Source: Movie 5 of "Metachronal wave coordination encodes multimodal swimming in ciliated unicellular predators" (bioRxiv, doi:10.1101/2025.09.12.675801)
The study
The authors use high-speed imaging of freely swimming Didinium nasutum, a single-celled predatory ciliate with two rings of cilia (an anterior band near the front and a medial band around the middle), plus a hydrodynamic model, to study how the timing of ciliary beating relates to swimming.

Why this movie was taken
Cells often spin in place with the anterior end against the coverslip, so each band lies roughly in one focal plane and can be seen around the whole circumference. This single panel shows the anterior band of one untreated, unlabelled cell; a companion movie shows the medial band of the same cell. The medial band is out of focus here and can appear as a blurred shadow. DIC (transmitted light, no fluorescent marker), 20x objective, recorded at 1000 frames per second. Frames were registered to cancel the cell's spin, so the picture edges turn and leave black corners. The printed clock runs from 0 to 502 ms. Scale bar 20 µm. The caption does not say from which end the cell is viewed.

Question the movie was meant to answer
How do the cilia of the anterior band move relative to one another while the cell spins in place?

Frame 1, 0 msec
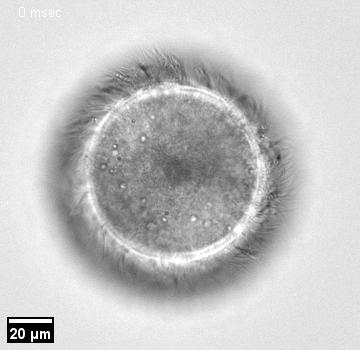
The system is a single hunting ciliate, Didinium, driven by two belts of motile cilia, with the anterior belt in focus here. From other work, each belt is built of short rows of cilia, and dynein motors sliding the microtubule doublets of each axoneme bend every cilium through a power stroke and a recovery stroke. Strokes aimed obliquely to the body axis both propel the cell and roll it. With its front end against the coverslip, this cell cannot advance, so its beating shows up as spin, which the registration has removed. The experiment asks whether cilia around the belt beat together, independently, or with a steady lag between neighbours, which would form a metachronal wave.

At the start, the cell body is round in this plane, about 80 µm across, with small refractile granules (probably vacuoles or lipid droplets) in its cytoplasm. Cilia reach roughly 15 µm beyond the cortex, many leaning obliquely. They are not all in the same posture: dense, dark clusters alternate with more spread cilia along the best-resolved arcs, suggesting that different sectors are at different phases of the beat. Elsewhere the fringe is fainter, probably because the cell is slightly tilted, and the medial belt likely adds to the blurred surrounding shadow. A single frame cannot show whether these clusters travel, or which way.

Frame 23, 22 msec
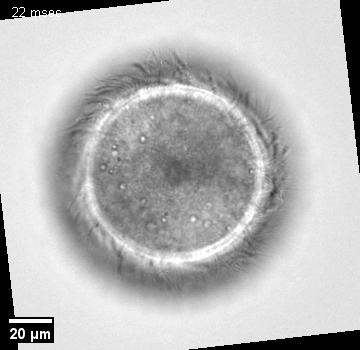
The anterior cilia are changing posture sector by sector while the cell body turns as a rigid unit: the cytoplasmic granules and cortex hold their arrangement once spin is removed, so the changes in the fringe come from axonemal bending. The correction amounts to 6–7° in 22 ms, so the cell is spinning clockwise in this view at roughly 0.8 turns per second. Both belts probably supply that torque.

Along the right-hand flank, cilia that began as a splayed fan and one compact dark tuft became several oblique tufts, while others just clockwise bunched from about 5 ms into a dark strand close to the cortex, probably folded for recovery. On the neighbouring arc, a convergent tuft present early had dispersed by about 16 ms. Such staggered timing argues against the whole belt beating in unison. In other ciliates a beat lasts about 30–100 ms, so this is probably only part of one cycle, too little to establish a travelling wave or its direction.

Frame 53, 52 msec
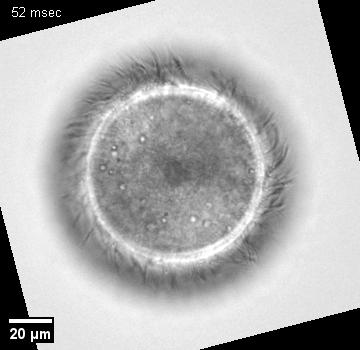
The right-hand cilia are moving from a folded posture into an extended one, out of step with their neighbours. The strand pressed along the cortex at 22 ms, probably cilia in recovery, is gone by about 37 ms. In its place stand curved, near-parallel cilia, longer and more separate by 42–52 ms, with tips leaning counterclockwise. The cell still spins clockwise, by about 8° in 30 ms, so effective strokes should push water counterclockwise; these cilia may be unfolding into or passing through that stroke.

Just clockwise of them, a compact dark tuft holds until about 32 ms, then fans out. A similar convergent tuft forms at the lower right by about 37 ms and persists. It gathers in place, so neighbouring groups are changing posture without a bend visibly passing from one to the next. In contrast, faint dark bands in the blurred shadow outside the fringe, where the medial belt lies out of focus, sweep clockwise at about 0.6° per ms. The medial belt therefore appears to carry a metachronal wave that most anterior tufts are not following. Across the upper left, densely overlapping cilia have also separated into steeper tufts.

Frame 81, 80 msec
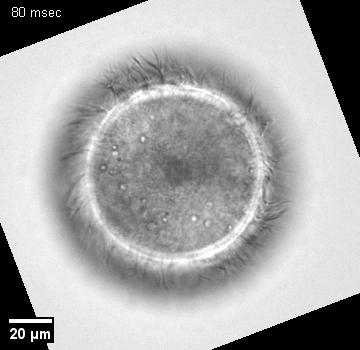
The anterior cilia on the right flank hand a bend clockwise to their neighbours, but this ordering stays local. The extended, curved cilia of 52 ms withdraw from about 61–66 ms and are replaced by strands curled close to the cortex, probably cilia in recovery. This folding front then advances clockwise through 80 ms, with a fan of extended cilia just ahead of it; the pattern shifts by roughly 20°. Cell spin cannot account for this shift, because the granules stay fixed after registration. The extended cilia were therefore probably late in their power stroke.

Farther clockwise, the convergent tuft breaks into shorter, separate tufts by about 66 ms without moving along the belt, and a second convergent cluster forms at the upper left from about 71 ms, also rooted in place. A short run of neighbours can thus beat in sequence while the rest of the belt does not join in. In the shadow of the medial belt, by contrast, dark bands keep passing clockwise, and each place darkens again after about 42 ms. The right-flank shift has a similar speed, so flow from the medial wave may be nudging these cilia, but that is a guess.

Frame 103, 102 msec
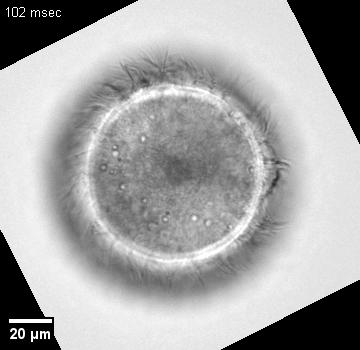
The anterior cilia on the right flank carry the local clockwise shift a little farther, and it then stops. Over 22 ms the fan of extended cilia at the lower right re-forms about 10° farther clockwise, then stands nearly still from about 92 ms, still extended at 102 ms, while the cilia just behind it stay folded against the cortex. The granules remain fixed, so the shift came from successive cilia bending rather than from body rotation.

Behind that quiet stretch, a new dark strand gathers from about 90 ms on the right flank. By 102 ms it stands off the cortex, with a few cilia projecting beside it whose tips swing counterclockwise, probably recovering cilia bundling as they start to unfold. The strand forms in place, where cilia had been folded, and is not a front arriving from the neighbouring arc. At the upper left, the convergent cluster has loosened into several crossing tufts rooted at the same sites, with no order among them. The sequence on the right flank therefore looks like a brief local coordination, not a wave running round the anterior belt.

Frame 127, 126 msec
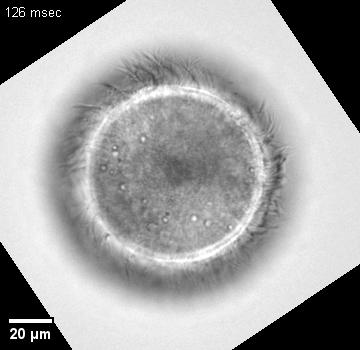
The anterior cilia on the right flank stay bundled and unfold unevenly, without passing a front along the belt. The dark strand of 102 ms holds its place and breaks gradually into short tufts between about 114 and 126 ms, while its outer cilia drift counterclockwise. The quiet stretch just clockwise fills with projecting cilia, so that by 126 ms a row of tufts covers roughly 20° that had been almost bare. This fits the strand being recovering cilia that separate as they unfold. The granules stay fixed and the spin is near 0.8 turns per second.

The lower-right fan regathers into a convergent tuft at 110–114 ms, then spreads and shortens, its tips leaning counterclockwise. That is opposite to the clockwise shift seen here earlier, so the phase order on this flank is not stable. Local clustering dominates, perhaps from hydrodynamic coupling between neighbours. At the top, crossing tufts settle into more parallel cilia leaning counterclockwise, while convergent tufts persist farther counterclockwise, so distant sectors remain out of phase.

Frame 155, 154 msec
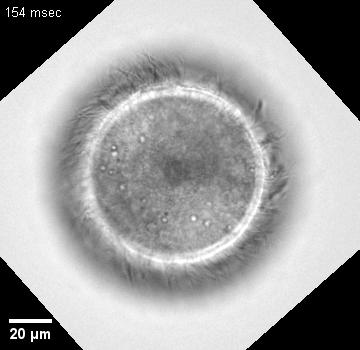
The anterior cilia on the upper-left arc pass from a few bundles into a broad field of cilia leaning the same way. Two convergent tufts with sparse cilia between them persist to about 135 ms. From 140 ms curved cilia fill the gap, and by 154 ms most of the arc leans counterclockwise, with the original tufts tilted that way too. This could be neighbours entering the same stroke in succession, although the overlap hides individual cilia and no travel direction is clear.

The right flank runs to a different schedule. Its row of tufts thins, a longer tuft projects at 140–149 ms, and by 154 ms curled strands lie near the cortex with extended tufts just clockwise. These groups change posture over fixed sites, with almost no movement of the pattern along the belt. The clockwise bands in the medial belt's shadow have meanwhile kept passing, so the two belts of one cell behave differently.

The cell still turns about 8° in 28 ms, so sectors beating out of phase, together with the medial belt, probably sum to a nearly steady torque.

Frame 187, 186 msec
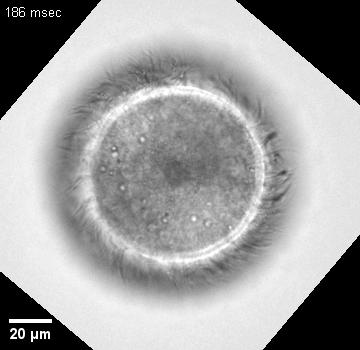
The anterior cilia on the upper-left arc are leaving the extended posture they shared at 154 ms and folding toward the cortex, sector by sector. Curled cilia show on the left flank at 159–165 ms. A dark knot then gathers on the upper-left arc and opens into tight loops near the cortex by 170–175 ms, and by 186 ms similar curls lie close to the top while cilia farther counterclockwise have thinned. This order suggests recovery spreading clockwise over this arc, near the cilia bases. However, the knot itself shifts little, the outer parts of the cilia show no consistent direction, and overlap prevents tracing one continuous front.

On the right flank, the strands curled at 154 ms give way to separate curved tufts by 170–186 ms, probably cilia unfolding. These tufts hold their places almost completely, so the ordering on the upper-left arc does not extend there. The cell keeps spinning at about 0.75 turns per second.

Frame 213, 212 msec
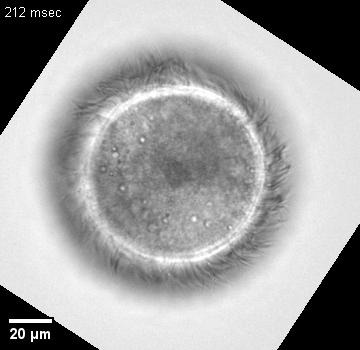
The anterior cilia on the right flank complete their unfolding and re-enter the extended posture, probably the start or middle of a new power stroke. The separate, hooked tufts of 186 ms hold their places until about 204 ms, then open quickly, so that by 208–212 ms they form a row of longer, near-parallel cilia leaning counterclockwise. This pause followed by quick opening fits cilia held together in bundles through recovery. The pause also outlasts much of the roughly 42 ms in which the medial belt's shadow repeats, so these tufts are not keeping time with the medial wave.

At the top, the cortical curls of 186 ms rise into upright tufts by 195–199 ms, then curve into a converging peak by 212 ms. That sector therefore opened earlier than the right flank, but nothing is seen travelling across the crowded arc between them, so the difference need not be a wave. The spin stays near 0.75 turns per second.

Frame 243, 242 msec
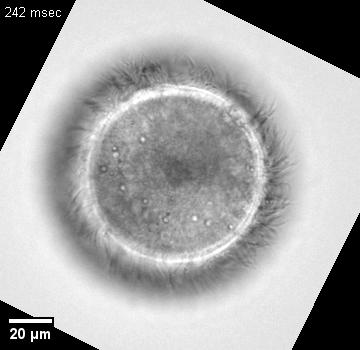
The anterior cilia are now resolvable along the lower-left arc, where bunching shifts slightly clockwise over a short stretch. A convergent tuft there swings upright by about 222 ms, stays rooted in place and loosens by 242 ms. Farther clockwise, curved cilia emerge along the cortex from about 227 ms, then on the left flank by 232–242 ms, leaning counterclockwise. Neighbours may be starting their strokes one after another here, although cilia tilting into focus could produce the same order.

At the top, the converging peak of 212 ms folds into a curved strand by 227–232 ms, then breaks into short tufts as a dark knot gathers just counterclockwise. Meanwhile, the right flank's extended cilia reach farthest around 222–232 ms and splay into a fan by 242 ms, probably well into their stroke, without any shift of the group along the belt. Neighbouring stretches therefore differ in whether they show any order at all.

The spin slows slightly, to roughly 0.6 turns per second, without pausing.

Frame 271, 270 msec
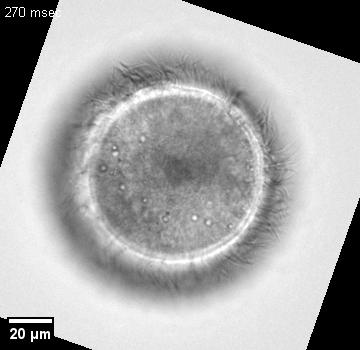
The anterior cilia around the upper right are sweeping counterclockwise over nearly fixed bases, as expected of a power stroke that spins the cell clockwise. One tuft points obliquely outward at 242 ms, steepens by 256 ms and lies toward the cortex by 265–270 ms. Just counterclockwise of it, a dark knot at the cortex darkens from about 247 ms, probably cilia already folded for recovery. Clockwise, the right-flank fan instead draws into a compact tuft at 256–265 ms, then loosens. Three adjacent groups are thus in different phases, but each changes in place and no front passes between them.

On the upper-left arc, the knot of 242 ms opens into long, parallel cilia leaning counterclockwise, not the cortical loops seen at 170–175 ms. Knots may therefore mark different phases of the beat, and their return is a poor clock for it. The left flank's curved cilia fade by about 256 ms, and curled cilia appear just clockwise by 265 ms. The spin is again near 0.7 turns per second.

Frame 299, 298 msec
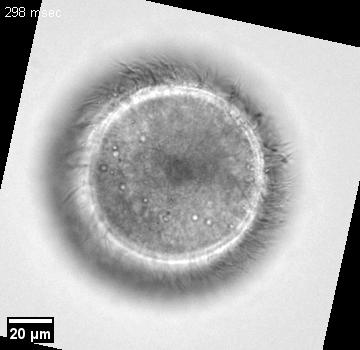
The anterior cilia on the upper-right arc finish their stroke and fold, while neighbours farther clockwise bunch together. The splayed fan, its tips leaning counterclockwise at 270 ms, shortens and hooks by 275–280 ms, then thins. Just clockwise, extended cilia converge from 284 ms into a crossing tuft that stays rooted through 298 ms. Behind them, the older cortical knot persists and a second gathers in the emptied stretch from about 289 ms, probably cilia bundling as they recover and holding together before they unfold, although a tilt of the stroke out of focus could also hide some cilia. What movement there is along this arc runs counterclockwise, with the sweep of the cilia, so a clockwise relay is absent here.

On the left flank, curved cilia return between 284 and 298 ms after fading near 256 ms. The upper-left cilia keep their counterclockwise lean throughout, so sectors stay out of phase while spin holds near 0.7 turns per second.

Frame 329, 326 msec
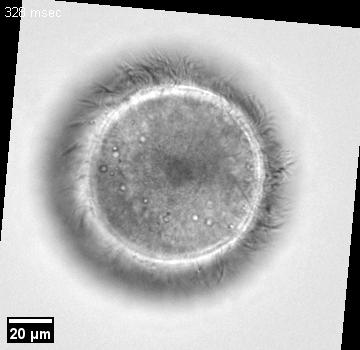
The anterior cilia on the upper-right arc unfold from recovery into a new stroke. The cortical knots of 298 ms loosen by about 308 ms, and parallel, curved cilia leaning strongly counterclockwise and lying low over the cortex replace them through the end of this interval. The sequence strengthens the reading of these particular knots as folded, bundled cilia. The pattern on this arc drifts counterclockwise as the cilia lean over, not clockwise.

Farther clockwise, the right-flank crossing tuft opens into a fan over nearly the same bases. The dense lower-right fringe separates into tufts from about 313 ms, and a crossing tuft emerges near the bottom last. Adjacent sectors thus change at different times, and opposite drifts on the two arcs argue against a single wave passing through both.

The upper-left cilia lose the shared lean they had kept: bundles converge at about 308–313 ms with sparse gaps between them, then curled strands appear just clockwise, probably the start of recovery. The left flank gains a separate bundle farther counterclockwise after 318 ms, again outside any clockwise order. Spin holds near 0.7 turns per second.

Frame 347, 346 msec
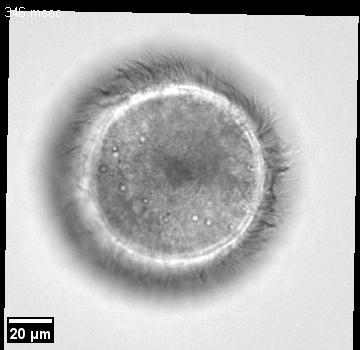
The anterior cilia on the upper-left arc unfold from recovery into a new stroke. The curled strands of 328 ms open from about 337 ms, and by 346 ms cilia lie nearly parallel and lean counterclockwise from the upper left across the top. A shared posture like this was also held at 270–298 ms and then lost, so agreement among neighbours here comes and goes. Farther counterclockwise, bundles that projected singly have given way to a dark cluster near the cortex, so neighbouring sectors stay out of phase.

The upper-right cilia reach farther and splay into a fan, probably well into their stroke, while right-flank cilia just clockwise gather into two tufts beside a dark strand along the cortex, probably cilia in recovery. The crossing tuft near the bottom disperses and another gathers roughly 10° farther clockwise; the second forms separately, so this is replacement and not a moving front. Fine cilia also appear on the lower-left arc from about 334 ms, but they are too faint to order. Spin continues at 0.6–0.7 turns per second.

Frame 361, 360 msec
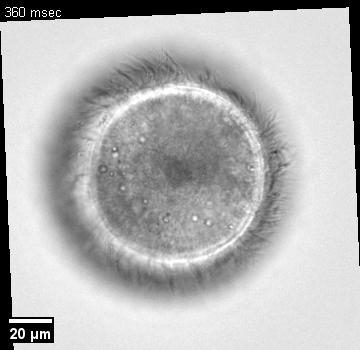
The anterior cilia on the right flank divide between folding and unfolding. Just clockwise of the splayed upper-right fan, which stays extended, two projecting tufts draw in and hook by 360 ms, probably finishing their stroke, as a dark strand fills in along the cortex beside them. The clockwise end of that strand dissolves from about 353 ms into short, separate cilia, and the neighbouring tuft loosens over a fixed base, as expected when bundled cilia leave recovery. The folded zone does not advance along the belt, so cilia a few micrometres apart are following their own timing.

The upper-left cilia remain extended with their counterclockwise lean, now as better-spaced strands. At the top they end in a converging peak, and a sparse gap opens between it and a small tuft just clockwise. That splits the continuous posture of 346 ms, so its coordination was brief. Near the bottom, several tufts stand out more clearly without a resolvable order. Spin stays near 0.6 turns per second despite these mixed phases.

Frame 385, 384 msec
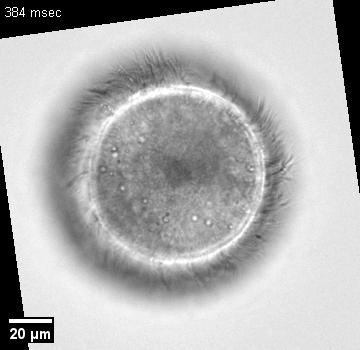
The anterior cilia on the upper-right arc pass a folded zone clockwise over a short distance, the clearest local sequence in this part of the recording. The dense strand near the cortex darkens at 364–368 ms, and its clockwise end then advances roughly 10–15° by 376 ms, leaving a sparse stretch behind that is probably cilia in recovery. Just ahead, the short, splayed cilia separate into a parallel, counterclockwise-leaning row from about 372 ms, with a steep tuft at its edge by 380 ms. Neighbours can therefore still beat with a lag, as they would in a metachronal wave, but the sequence spans only this arc.

On the right flank next to it, the hooked tufts do not take up the folded phase; they regroup in place, and a longer tuft extends from about 376 ms, probably starting another stroke. The local sequence therefore ends at its neighbours.

At the top, the converging peak holds until about 376 ms, then opens into parallel cilia whose tips have swung counterclockwise, while bundles farther that way gather nearer the cortex. Spin continues near 0.7 turns per second.

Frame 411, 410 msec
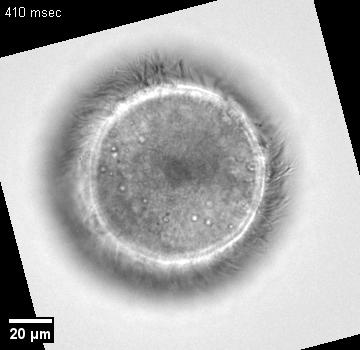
The anterior cilia on the upper-right arc finish a stroke and fold, while neighbours just clockwise stay extended. The steep tuft at the counterclockwise edge of this row is lost by about 393–397 ms, leaving sparse cortex. Small dark knots sit close to the cortex from about 390 ms, probably bundled cilia in recovery, and they keep their places through 410 ms. Next to them, the right-flank cilia regroup into an oblique, partly crossing tuft. Movement along the upper-right arc is mixed, so the short clockwise sequence just seen there has broken up.

At the top, parallel cilia curve farther counterclockwise through 393–401 ms, then gather into dark, convergent tufts by 406–410 ms. Just clockwise, a short hooked tuft appears near 397 ms and straightens, probably unfolding. On the upper left, bundles loosen into curved cilia sharing a counterclockwise lean, so order there remains unclear. The spin is near 0.7 turns per second.

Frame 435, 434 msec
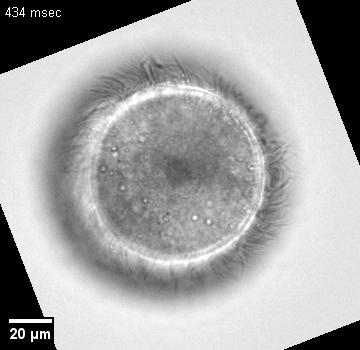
The anterior cilia on the right flank finish their stroke and fold next to a group that is already folded. The oblique, crossing tuft of 410 ms breaks down by about 418–422 ms, and by 430–434 ms curled loops lie near the cortex in its place, roughly 25–30° clockwise of the knots that marked folded cilia at 410 ms. Ahead of the loops, lower-right cilia separate into long, curved strands leaning counterclockwise, probably in their power stroke. The order is clockwise on this flank, but the clearest older knot persists, so folding is added beside it; the recovery zone has not simply moved on. Behind, short curved cilia rise on the upper-right arc from about 422 ms, with the pattern there drifting counterclockwise.

On the upper-left arc, the counterclockwise part fades into a thin strand along the cortex by 430–434 ms, probably folding first, while cilia just clockwise become long, parallel and strongly tilted, as expected late in a stroke. At the top, the convergent tufts regroup into fewer, steeper bundles in place. Spin holds near 0.7 turns per second.

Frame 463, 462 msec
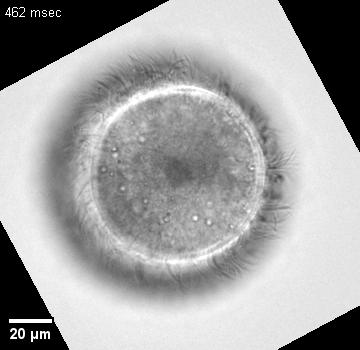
The anterior cilia on the right flank leave recovery while a neighbouring group stays folded. The cilia just counterclockwise of the curled loops extend from about 443 ms into an open fan by 453–462 ms, probably starting a new stroke. The loops themselves condense into two dark knots by 457–462 ms, the second roughly 10° farther clockwise. Ahead of them, the long strands of 434 ms, probably in their power stroke, draw into separate tufts. Phase is thus ordered clockwise over this flank for the moment, through discrete bundles that stay rooted.

On the upper-left arc, the tilted cilia bunch at 439–443 ms, then give way to a broad field of steeper cilia by 453–462 ms. Cortical folding would be expected after a late-stroke posture, but none is clear; recovery there may be brief or out of focus. At the top, steep bundles tilt counterclockwise and loosen, as a dark tuft appears on the upper-right arc from about 453 ms. Sectors thus remain staggered, and spin holds near 0.7 turns per second.

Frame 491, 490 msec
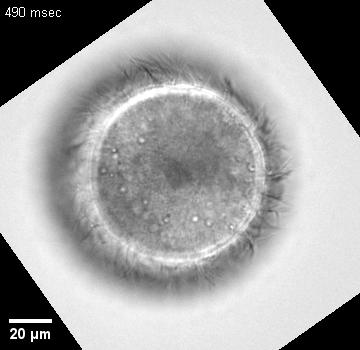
The anterior cilia on the right flank unfold into a new stroke while cilia on the lower right fold, the longest clockwise ordering on this flank. The two cortical knots of 462 ms loosen from about 471 ms, though the second stays dark at its base. Cilia beside the first join the fan in a compact, projecting tuft, and farther clockwise separate, curved tufts extend. By 485–490 ms hooked strands lie near the cortex roughly 35° clockwise of the old knots, probably cilia in recovery, and extended cilia just ahead of them splay near the bottom. Since the granules stay fixed, the change lies in the cilia, and it proceeds through discrete bundles.

Other sectors do not share it. On the left flank a small tuft emerges and its cilia drift counterclockwise. On the upper-left arc, the broad field of cilia thins progressively, leaving little in focus by 490 ms. Just clockwise, dark strands sharpen from about 476 ms and tilt strongly counterclockwise, probably late in their stroke. Clockwise spin holds near 0.7 turns per second despite these staggered phases.

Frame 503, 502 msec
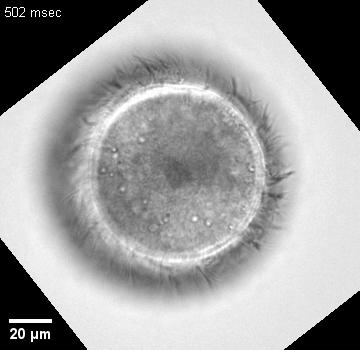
The anterior cilia on the upper-right arc unfold into a new stroke as the recording ends. Strands lying along the cortex at 490 ms rise into separate, upright tufts, and by 502 ms a row of cilia leaning counterclockwise runs toward the right flank.

On the right flank the splayed cilia draw into two compact, projecting tufts over fixed bases, while the hooked strands at the lower right condense into a knot, probably bundled in recovery. Ahead of them, cilia near the bottom straighten and lengthen. On the upper-left arc, a dark tuft and a small hook appear from about 496–498 ms, probably cilia re-entering focus as they unfold.

Spin holds near 0.7 turns per second. Overall, the anterior belt beats in local groups without belt-wide coordination: short clockwise sequences come and go, counterclockwise shifts occur too, and most tufts keep their places with no common rhythm that can be measured. The regular clockwise bands in the surrounding shadow, about 24 passing each point every second, show that the medial belt of the same cell keeps its metachronal wave.

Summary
Didinium spins on its anterior end by beating two belts of cilia. From other work, dynein-driven sliding of microtubule doublets bends each cilium through a power stroke and a recovery stroke. Because the cell is held against the coverslip, its beating appears mainly as rotation, about 128° clockwise in 502 ms, a nearly steady 0.7 turns per second. Both belts probably supply the torque.

After spin is removed, the granules stay fixed while the anterior cilia keep extending, folding and bunching. Most tufts stay rooted in place, often for tens of milliseconds, and distant sectors are out of phase. Short clockwise sequences appear on the right side (52–92, 360–384 and 410–490 ms), but they end within a limited arc, and counterclockwise shifts occur elsewhere (upper right, 242–328 ms). No repeat time can be measured for the anterior postures. Outside this fringe, the blurred shadow of the medial belt shows about 13–16 crests circling clockwise, each place repeating every 42 ms or so.

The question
The anterior cilia beat, but not as a coordinated belt. They do not move in unison, and no metachronal wave runs around them: clockwise and counterclockwise movement nearly balance, apart from a slight clockwise bias close to the cortex and the brief local sequences. The medial belt's shadow in the same frames is the built-in comparison, because its clockwise wave persists throughout and is obvious in the companion movie of this cell. That movie is viewed from the posterior with the same clockwise spin, so this view is probably posterior too. Its caption puts the medial power strokes toward the viewer, making the clockwise medial wave dexioplectic. Overlap, poor focus on the lower left and strokes leaving the plane limit what can be said about single cilia.

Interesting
1. One cell keeps a wave in its medial belt while its anterior belt has none. Contact or crowding against the coverslip may disturb the anterior cilia, but this movie cannot test that. The anterior belt could be compared in cells swimming freely and in cells spinning at a surface. I am confident of the difference and unsure of its cause.

2. Cilia gather into tufts that stay rooted, including two compact tufts on the right flank at 502 ms. A tuft could be one short ciliary row acting as a unit, or neighbours drawn together by flow. In Stentor, fibres joining neighbouring ciliary plates are needed for a wave along the whole band (PMC7017328), so the links between anterior rows in Didinium would be worth examining.

3. Spin stays nearly steady although anterior strokes are uncoordinated. The orderly medial wave and averaging over many anterior tufts could both explain this. I am moderately confident. Frame-by-frame spin could be compared with phase in each belt.

